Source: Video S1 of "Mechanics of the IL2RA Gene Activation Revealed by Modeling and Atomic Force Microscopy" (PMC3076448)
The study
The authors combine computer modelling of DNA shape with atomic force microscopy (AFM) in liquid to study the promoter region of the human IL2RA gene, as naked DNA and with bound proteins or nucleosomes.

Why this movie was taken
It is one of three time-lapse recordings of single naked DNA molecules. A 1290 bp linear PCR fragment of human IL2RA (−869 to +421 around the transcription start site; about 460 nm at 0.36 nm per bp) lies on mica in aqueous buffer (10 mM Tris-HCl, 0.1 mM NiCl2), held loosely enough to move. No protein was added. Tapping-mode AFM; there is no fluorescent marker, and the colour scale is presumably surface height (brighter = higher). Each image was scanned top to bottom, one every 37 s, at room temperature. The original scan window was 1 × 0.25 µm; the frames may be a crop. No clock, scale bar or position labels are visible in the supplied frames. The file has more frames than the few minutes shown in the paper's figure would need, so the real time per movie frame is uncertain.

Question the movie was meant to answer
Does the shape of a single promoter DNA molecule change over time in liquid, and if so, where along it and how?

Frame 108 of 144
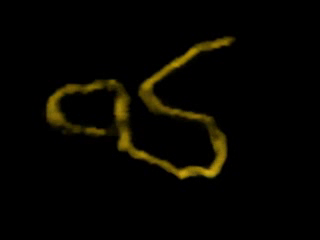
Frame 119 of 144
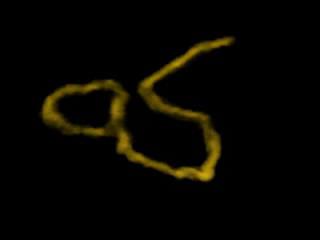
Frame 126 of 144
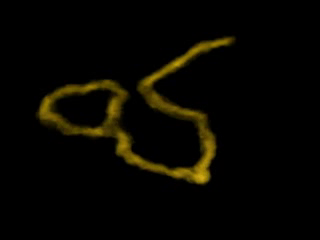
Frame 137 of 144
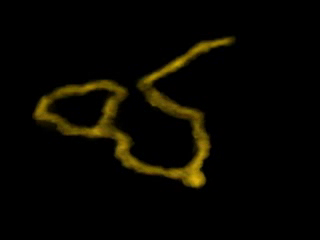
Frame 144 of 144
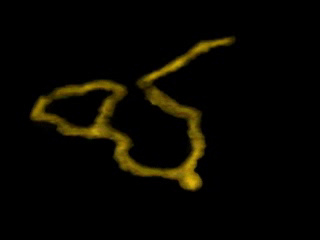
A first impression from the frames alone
A compact knob on a narrow neck forms at an internal bend of protein-free DNA. Seen: the bend is already distinct in the scan near frame 98. By the last scan it is a rounded body about 14 nm across on a pinched neck, outside the loop, against about 8 nm for the strand. Visible contour is nearly unchanged, so little duplex can be stored in it. Established: using the stated fragment ends, 190 nm is about 530 bp from the arm's end. That is near -110 if the arm is the downstream end, or near -340 if it is the upstream end. The first falls in the region usually called PRRII (about -137 to -64), where, as I recall, this paper proposes an intrinsic negative supercoil. Inference: a small writhed fold or crossing could look like this. An adsorbed particle or a nickel-bridged kink could too. The notes report knobs at about 175 and 200 nm in two companion recordings, which makes a sequence preference worth testing, but the orientation was not measured.

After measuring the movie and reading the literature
Known DNA loop appears as a knob
A small knob does appear on this protein-free DNA, but the authors already show it as a loop growing out of a coiled region, and the smooth growth in the movie is interpolated between only about four scans.

The knob is real in the final image, but it is the paper's own reported event. What cannot be tested here comes first: whether strands cross, in which hand, how high the body is, and which DNA end is which. These need raw scans or end labels.

Seen. In the last of four key images a rounded body sits outside the broad loop, about 14-15.5 nm wide against 7-11 nm for the strand. A site-blind scan along the contour finds it as the strongest peak in that image, 2.3 times the median. It lies about 190 nm from the upper-arm end. The neck is pinched on one side only.

The timing needs correcting. Intensity runs in nearly straight lines with breaks near frames 49 and 99, and the outline moves almost linearly between them; both companion movies behave alike. The key images match by eye the 0, 4, 6 and 8 min panels of Figure 2E. The swelling after frame 99 is interpolation; one scan supports the knob.

Repeats. On the authors' orientation, 3 of 3 molecules carry a knob or spur within a range of about 70 bp, and 2 of 3 show it appear during recording. S2 has it in all four later key images, though near -52 to -66 bp, just downstream of PRRII. S3 has only a weak spur near -120 bp, detected in 6 of 7 key images. Three molecules chosen by the authors are a weak sample, and the orientation match looks loose for this very molecule. Better support is the authors' map of 21 loops and the lack of knobs in four control stills.

The paper reports this directly. Figure 2E says a loop formed out of the supercoiled region after 8 minutes, Figure S8 enlarges the same knob, and Figure 4A models the supercoil on naked DNA. Later work shows curvature pinning plectonemes on bare, torsionally constrained DNA.

Against the loop reading. Visible contour fell by only 3-6 px in the last step and 11-17 px overall, while a typical 94 nm loop would remove about 110 px. Heights reach only about 1.3 nm. Knob brightness equals about 39 nm of strand on an uncalibrated scale, so a 30-40 nm fold remains possible. A kink or a stuck particle also remains possible; loose particles are visible in the paper's fields.

My commitment is a small local duplex fold, about 65%, already published and not new.

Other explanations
1. Adsorbed particle at a bend, about 15%. For: stray bodies on the mica in Figs. S2A, S6A, S7A; contour barely shortens. Against: similar site in 3 of 3 molecules; persists through 4 of 4 key images in S2.
2. Surface- or nickel-bridged kink without crossing, about 20%. For: little stored contour, modest height, the weak S3 spur. Against: rounded, wide and bright in S1 and S2.
3. Morphing artefact: below 3% for the knob itself, because Fig. 2E at 8 min and Fig. S8A show it; about 95% for the smooth growth.
4. Wrong orientation, putting the S1 knob near -334. Untested; the height-to-pitch match in Fig. S3 looks loose for this molecule.

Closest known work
PMC3076448 (source, opened): same molecule, event and site, read as a left-handed loop. Nothing is left as new about the knob; only the interpolation and the small contour loss are added here, as cautions.
PMC6301789 (opened, passages): intrinsic curvature pins plectonemes on bare DNA, with hot spots upstream of prokaryotic start sites; same idea, but torsionally constrained, stretched DNA.
PMC5224516 (abstract only): simulated plectoneme-tip bubbles pinned at AT-rich sequence.
PMC8478907 (abstract only): sequences localised to superhelical apices.

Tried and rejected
Growth as a real time course: rejected. A 94 nm stored loop by contour loss: not seen, stable over four tracing settings. Symmetric neck: not seen. Site-blind scan for knobs elsewhere: other peaks exist in S1 frames 1-99 and at molecule ends in S2, so brightness alone does not identify a knob. First S3 trace followed a stray pixel and was redone. Brightness is only a proxy for height, since display scale changes between key images. Match of key frames to Fig. 2E was by eye only. Literature searches found mainly the source paper.

